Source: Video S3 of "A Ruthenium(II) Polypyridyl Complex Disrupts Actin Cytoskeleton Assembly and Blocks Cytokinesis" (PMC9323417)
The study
The authors test what a dinuclear ruthenium(II) polypyridyl complex, RuRuPhen, does to actin in cell-free assays and to the cytoskeleton, movement and division of cultured human cancer cells.

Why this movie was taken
To follow living A2780-CP70 (CP70) cells in 100 µM RuRuPhen, for comparison with untreated cells. It is a single field in grey transmitted light with a red overlay. The paper does not say what the red is; earlier work used RuRuPhen to image DNA in cells, so it may be the compound's own light emission. The listed time span is 0–20 h; 121 frames would make about 10 min per frame if evenly spaced. No clock or scale bar is visible in the first and last frames. The black band in the first frame looks like a recording fault.

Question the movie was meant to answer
How do the cells' shape, movement and division proceed over 20 h with the compound?

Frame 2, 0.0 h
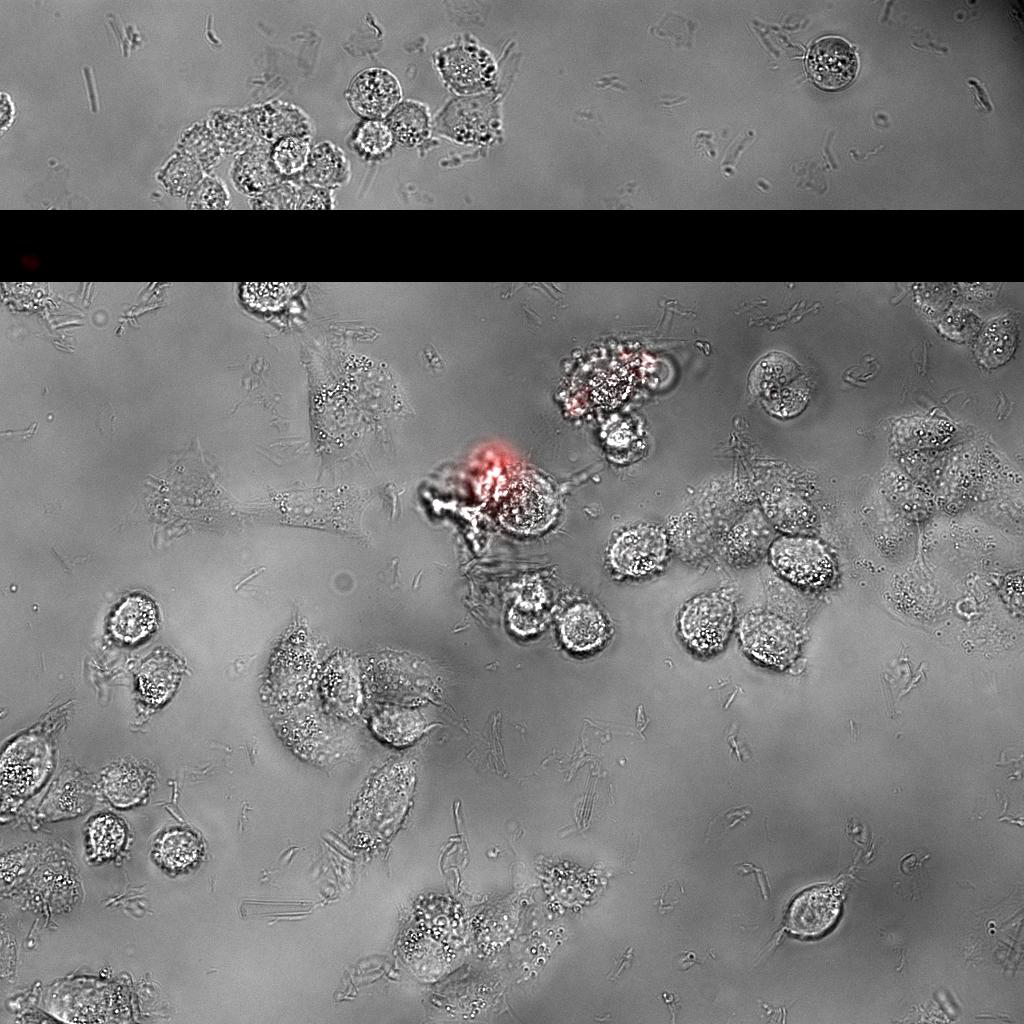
These are A2780-CP70 cells, a cisplatin-resistant human ovarian cancer line growing attached to a surface. Such cells normally spread and crawl by polymerising actin at their edges, gripping the substrate through adhesions and pulling with myosin. For division they stiffen the actin cortex, round up, and pinch apart with an actomyosin ring. If RuRuPhen disturbs actin inside cells, spreading, crawling and cytokinesis should all suffer, and the next 20 h test that.

Only the strip above the black band shows the start. Below it lies a misplaced picture from later in the recording, so neither its flat cells nor its red signal describe cells at 0 h. In the strip, the upper-left cells form a lobed cluster with a bright round cell on top, and others nearby are smooth, vesicle-filled spheres. These could be mitotic, loosely attached or stressed, and one frame cannot separate these. I see no red signal in the strip.

Short rods lie on the substrate. The companion movie that also gains red signal has them, but the two nearly free of red do not, so they may be precipitated compound rather than cell debris.

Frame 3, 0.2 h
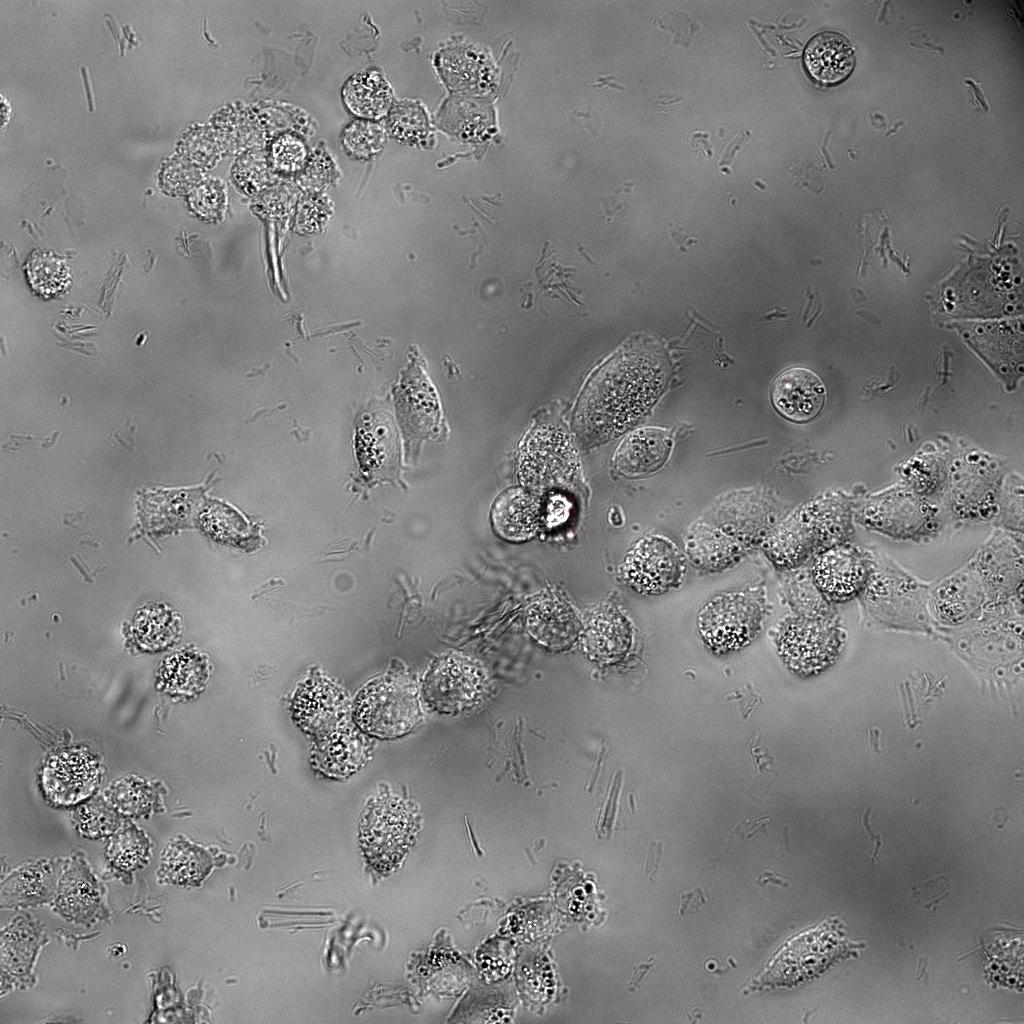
In the one strip where these two frames can be compared, the upper cells barely change: the clustered and round cells hold their places and outlines, as expected over about 10 minutes for poorly spread cells.

This is the first complete view of the field, so it is the baseline. Most cells are compact or round, with knobbly margins; some are elongated, with short spikes that could be retraction fibres, new protrusions or rods stuck to them. Adhesion and actin thus support only limited spreading. A few cells, including a vesicle-filled one right of the central group and one alone near the upper edge, are smooth spheres, as expected for mitosis. Dark-rimmed vesicles, possibly vacuoles or lipid droplets, fill several cells. Red is nearly absent, with only traces at a dense, probably dead body in the central cluster and in the vesicle-filled sphere, so uptake remains unproven.

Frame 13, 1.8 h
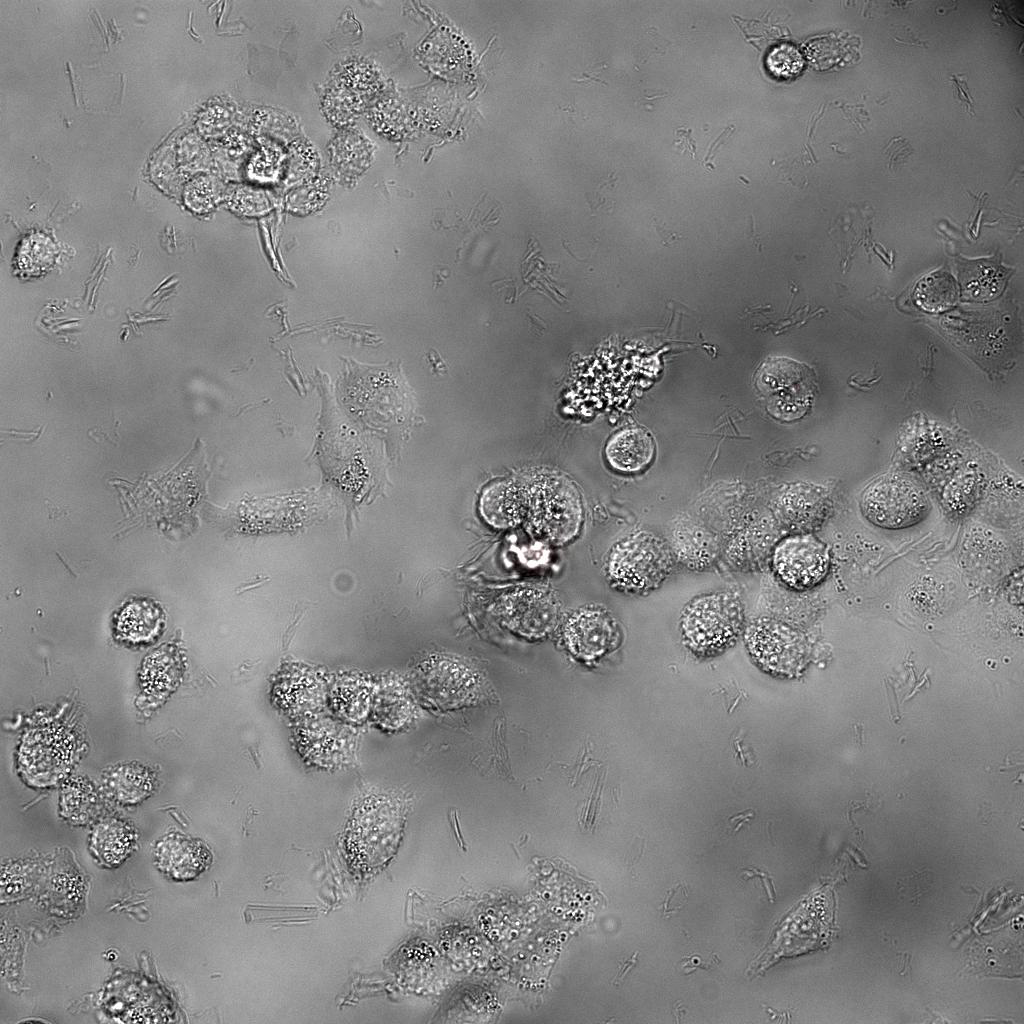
The actin machinery still works in many of these cells: at least five divide within the first 1.7 h. The vesicle-filled sphere right of the central group is a furrowed dumbbell by 0.3 h, so it was mitotic; its halves then press back together with a seam between them and stay rounded. The isolated sphere near the upper edge is two cells by 0.7 h. A cell in the chain below the central group and one in the right-hand group round up and split by 1.0 h, and a flat cell in the upper-right group rounds by 1.5 h and is two by 1.7 h. The small oval cell near the centre rounds up too, perhaps entering mitosis.

Elsewhere, the left-hand cells and the lower group flatten and extend thin margins, so the limited spreading at 0.2 h was not fixed.

The large elongated cell stays spread until about 1.3 h, then collapses by 1.5 h into a mass of blebs. That looks apoptotic; apoptotic blebbing needs ROCK1-driven actomyosin contraction [PMC8087448], but one death cannot be attributed to RuRuPhen. It shows no obvious red, which stays mainly on the older dense body, so early death alone does not bring the signal.

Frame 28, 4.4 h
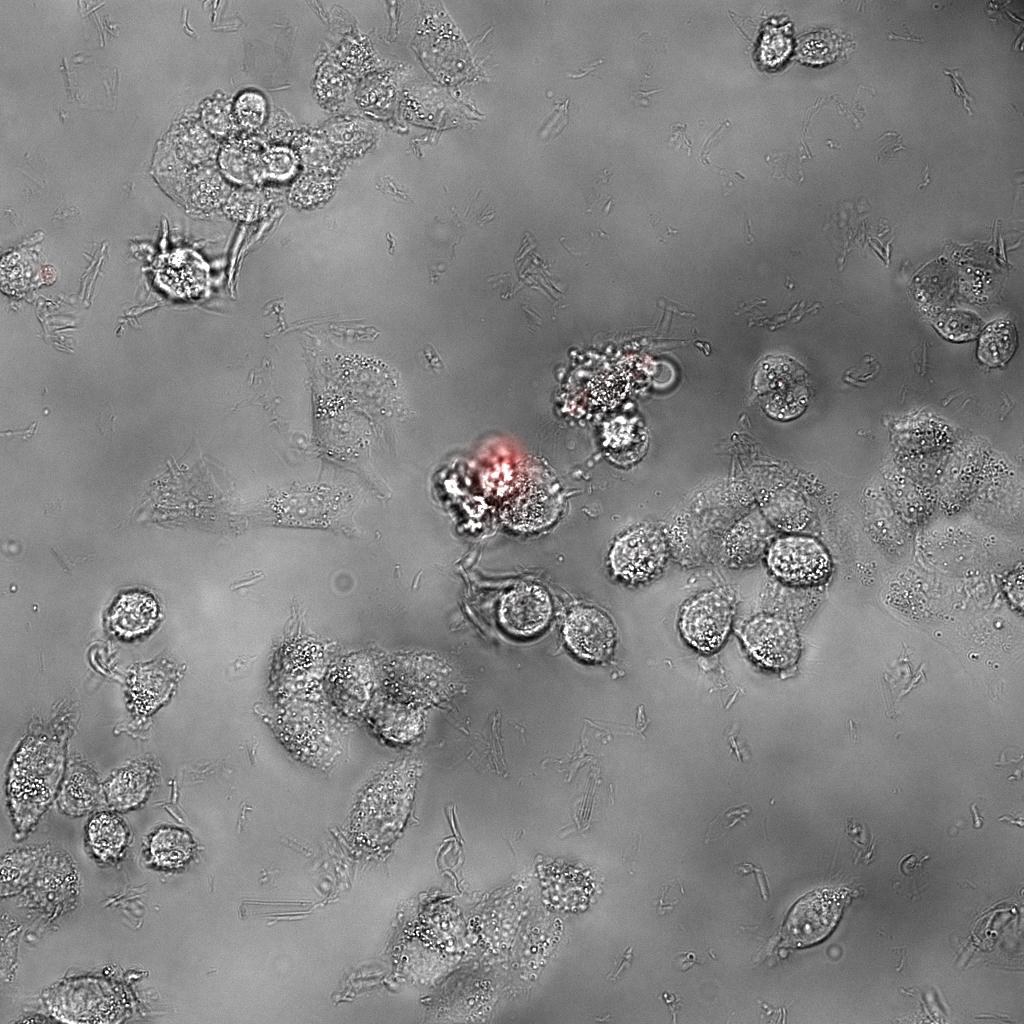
The dying cells are now taking on the red signal, but only late. The elongated cell that collapsed near 1.4 h stays almost unmarked until about 3.7 h, then gains red patches and clear bubbles. Its membrane probably leaks by then, letting RuRuPhen reach nucleic acid if the red is its emission; autofluorescence remains possible. In the central cluster, one cell rounds and collapses into blebs between 3.4 and 3.7 h, while red strengthens steeply around it and the older dead body.

Cytokinesis still works: the small oval cell splits into two between 2.5 and 2.7 h, though by 3.4 h at least one daughter is blebbing. A cell in the upper-right group is two by 4.0 h. In the upper-left cluster a cell balloons into a smooth sphere by 4.0 h and is two by 4.2 h. The vesicle-filled pair stays pressed into one round outline with a seam, so abscission is unproven.

A left-hand cell elongates and the chain group spreads further. A spiky round cell travels several cell widths within about 40 minutes, stops beside the upper-left cluster, backs off and returns. Crawling and rolling while loosely attached could both do this; some of its spikes look like rods stuck to its surface.

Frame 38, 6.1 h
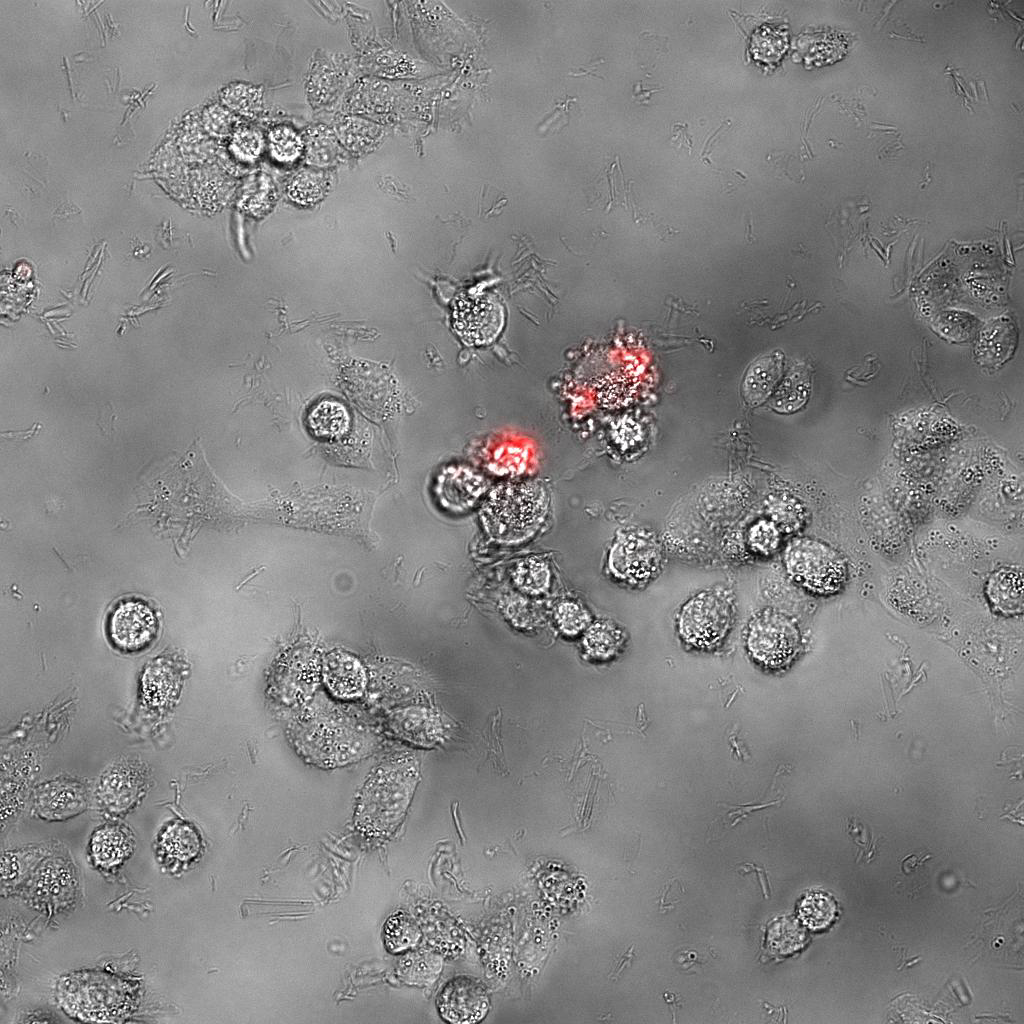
A wave of divisions shows that the actin cortex and contractile ring still work in many of these cells. The lower-right spindle-shaped cell rounds up by 5.2 h, shows what is probably an aligned metaphase plate at 5.5 h, furrows by 5.7 h and is two cells by 6.1 h. Both cells below the central cluster divide too, one by 4.7 h and the other at 5.7–6.1 h. A sphere in the lower group is two by 5.7 h, a round cell in the right-hand group splits by 6.1 h, and a sphere in the upper-left cluster is probably two by 5.2 h. A flat left-hand cell rounds up by 5.4 h and by 6.1 h is a smaller round cell over a flat one, probably its daughters. The vesicle-filled pair now has separate outlines, though a bridge could remain.

Red stays with dead material. The collapsed elongated cell loses its large clear bubble by 5.2 h and its patches brighten, consistent with late membrane rupture and dye binding. The blebbing central cell becomes branched, then rounds up unmarked by 5.7 h, so it may still be sealed.

The spiky cell leaves the upper-left cluster for a point several cell widths away by 5.5 h. Before that, the cluster's rod-like tail bends toward it and straightens once it has gone, so it was probably pulling on the tail, which drift alone would not do.

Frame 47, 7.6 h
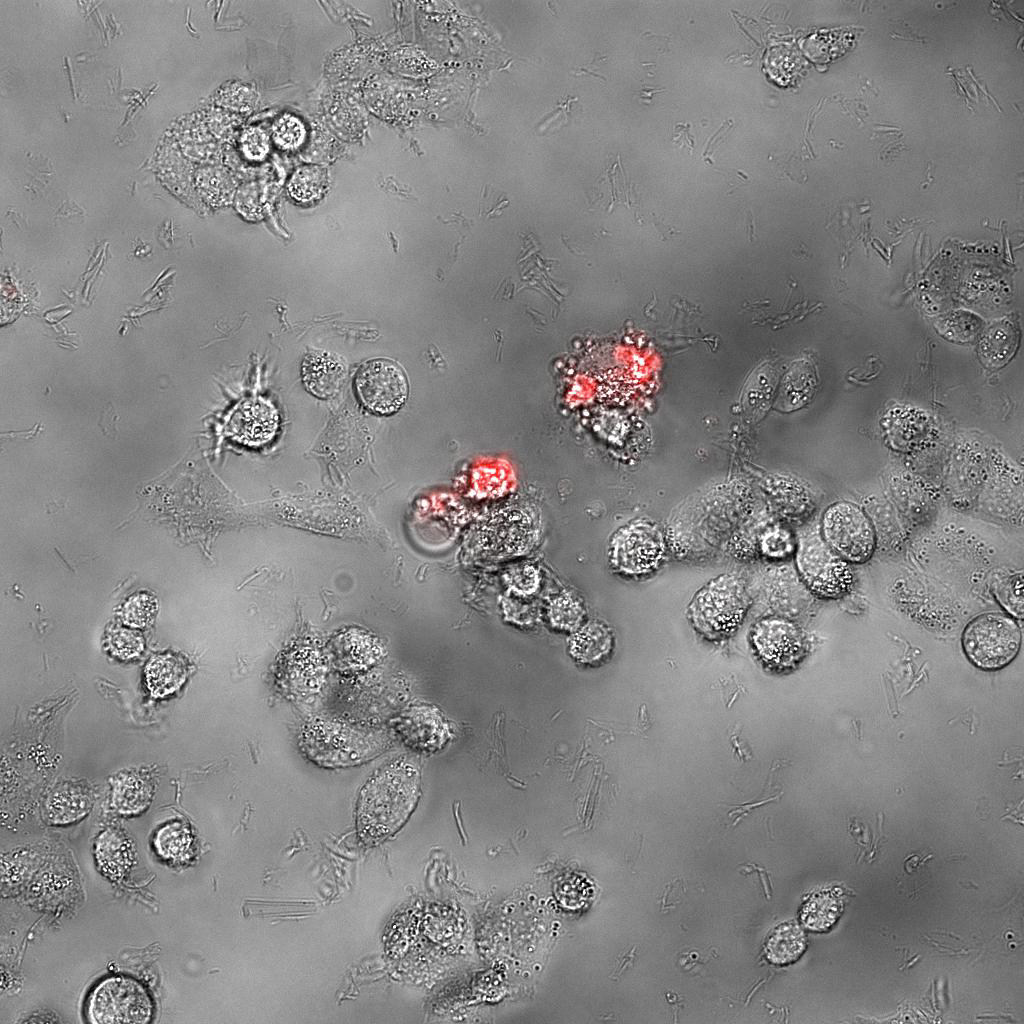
One more cell now loses membrane integrity while its neighbours keep dividing. The round cell on the left of the central cluster, almost unmarked at 6.1 h, is the one that blebbed near 3.7 h. It swells a clear bubble by 6.7–7.1 h and gains red patches beside it that strengthen by 7.6 h. This repeats the elongated cell's sequence, with about three hours between blebbing and signal, and supports the red entering through a failing membrane, perhaps as RuRuPhen, though autofluorescence is not excluded.

The cortex and ring still work elsewhere. A round left-hand cell becomes two by 6.2 h. Flat cells at the right and lower left become large, smooth spheres by about 7.1–7.4 h, probably entering mitosis; the right one shows a central band at 7.4 h that may be its metaphase plate. An oval cell in the right-hand group is rounding at 7.6 h but has not split. The vesicle-filled pair draws apart and tapers at its base, so adhesion is returning, though a bridge could remain.

The spiky cell reaches the upper-left cluster by about 6.8 h, then retreats to the flat left-hand cells. This reversal does not suit a steady current, but it cannot by itself separate crawling from rolling.

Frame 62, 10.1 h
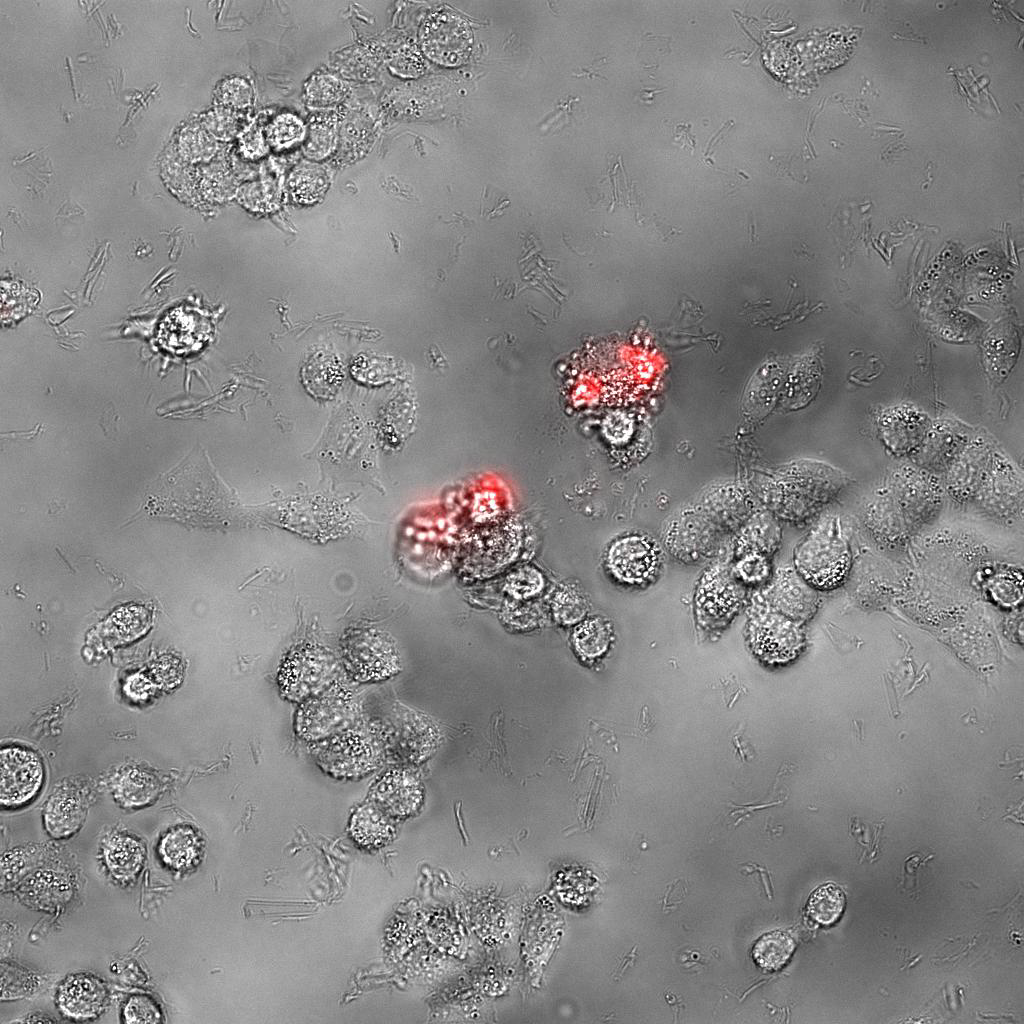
Mitosis keeps running to completion, so at 8–10 h these cells can still build a stiff cortex and a working contractile ring. The spheres at the lower left and the right, and the round cell beside the flat left-hand cell, are each two cells by 7.7 h, confirming them as mitotic; the oval cell in the right-hand group follows by 7.9 h. The oval cell below the lower group rounds by 8.4 h and is two cells by 8.9 h; a left-hand cell does likewise by 8.7 h. Another becomes a smooth sphere at the left edge by 9.8 h, probably entering mitosis.

Respreading is uneven. The flat left-hand cell's new neighbours elongate, but the lower-right daughters from about 6 h remain rounded, suggesting weak adhesion; this movie alone cannot blame RuRuPhen.

In the dying cell on the central cluster, red spreads as its clear bubble fades, consistent with advancing membrane failure. Dividing cells stay unmarked.

The spiky cell drops a bundle of rods on the substrate at about 8.5 h, touches the upper-left cluster and turns back by 9.2 h. It has therefore been carrying and rearranging rods, which fits a cell that grips its surroundings better than one merely carried by fluid.

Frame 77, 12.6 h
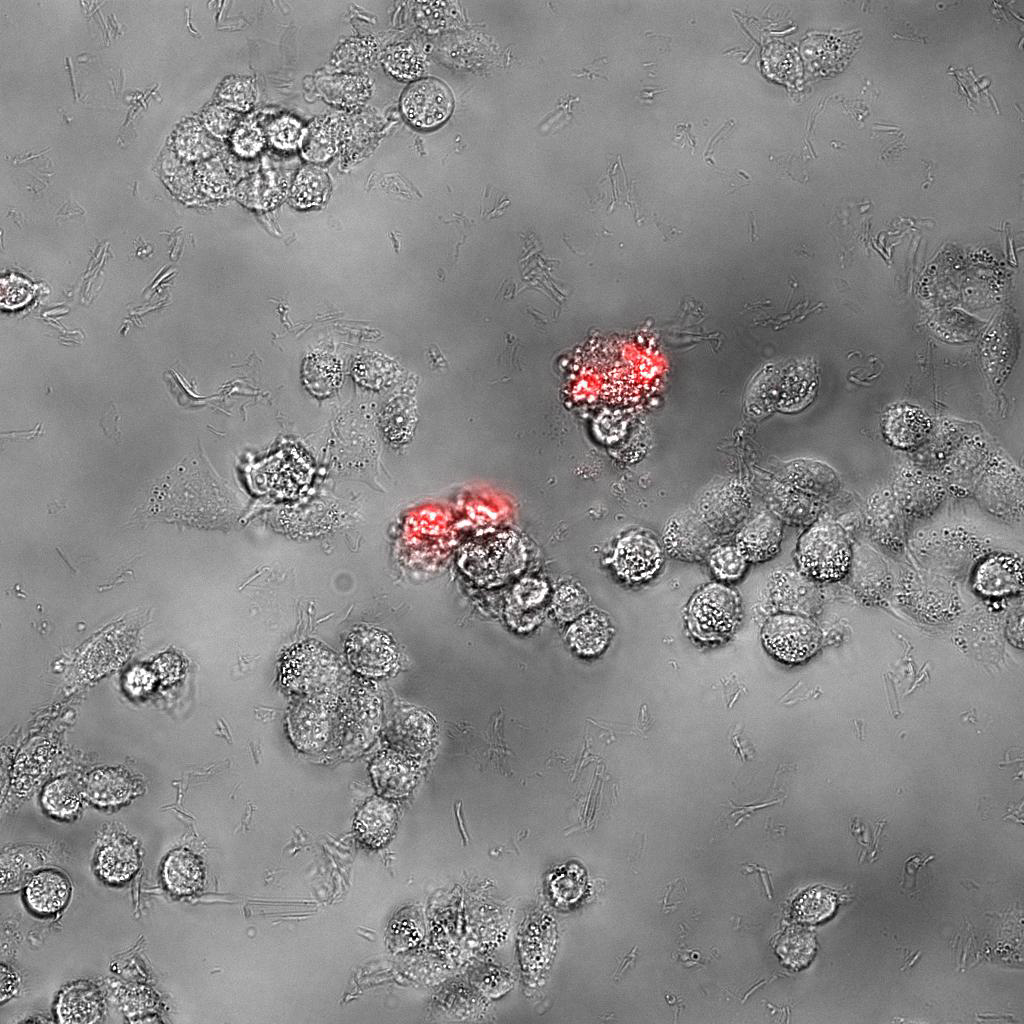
The spiky cell behaves like a crawler. From 10.1 to 12.6 h its net travel is about three cell widths, mostly in steps of up to about one cell width per 10 minutes with pauses between them. It keeps changing its projections, pulls the dropped rod bundle into a new shape at about 11.0 h and ends over the flat left-hand pair. It probably grips and pulls, so its actomyosin seems active, though some spikes may be rods stuck to it.

Mitotic entry continues. The sphere at the left edge gives way to smaller cells by 10.6 h, probably daughters, and nearby cells elongate and flatten by 12.6 h. A cell beside the upper-left cluster becomes a smooth sphere by 12.3 h, and a flat lower-left cell rounds too, both probably for mitosis.

The lower-right daughters stay round and end up side by side, so adhesion remains weak there.

In the dying central cells, the clear bubble shrinks and red contracts into compact patches, suggesting collapse after membrane failure; focus may contribute. Spreading and dividing cells still show no obvious red.

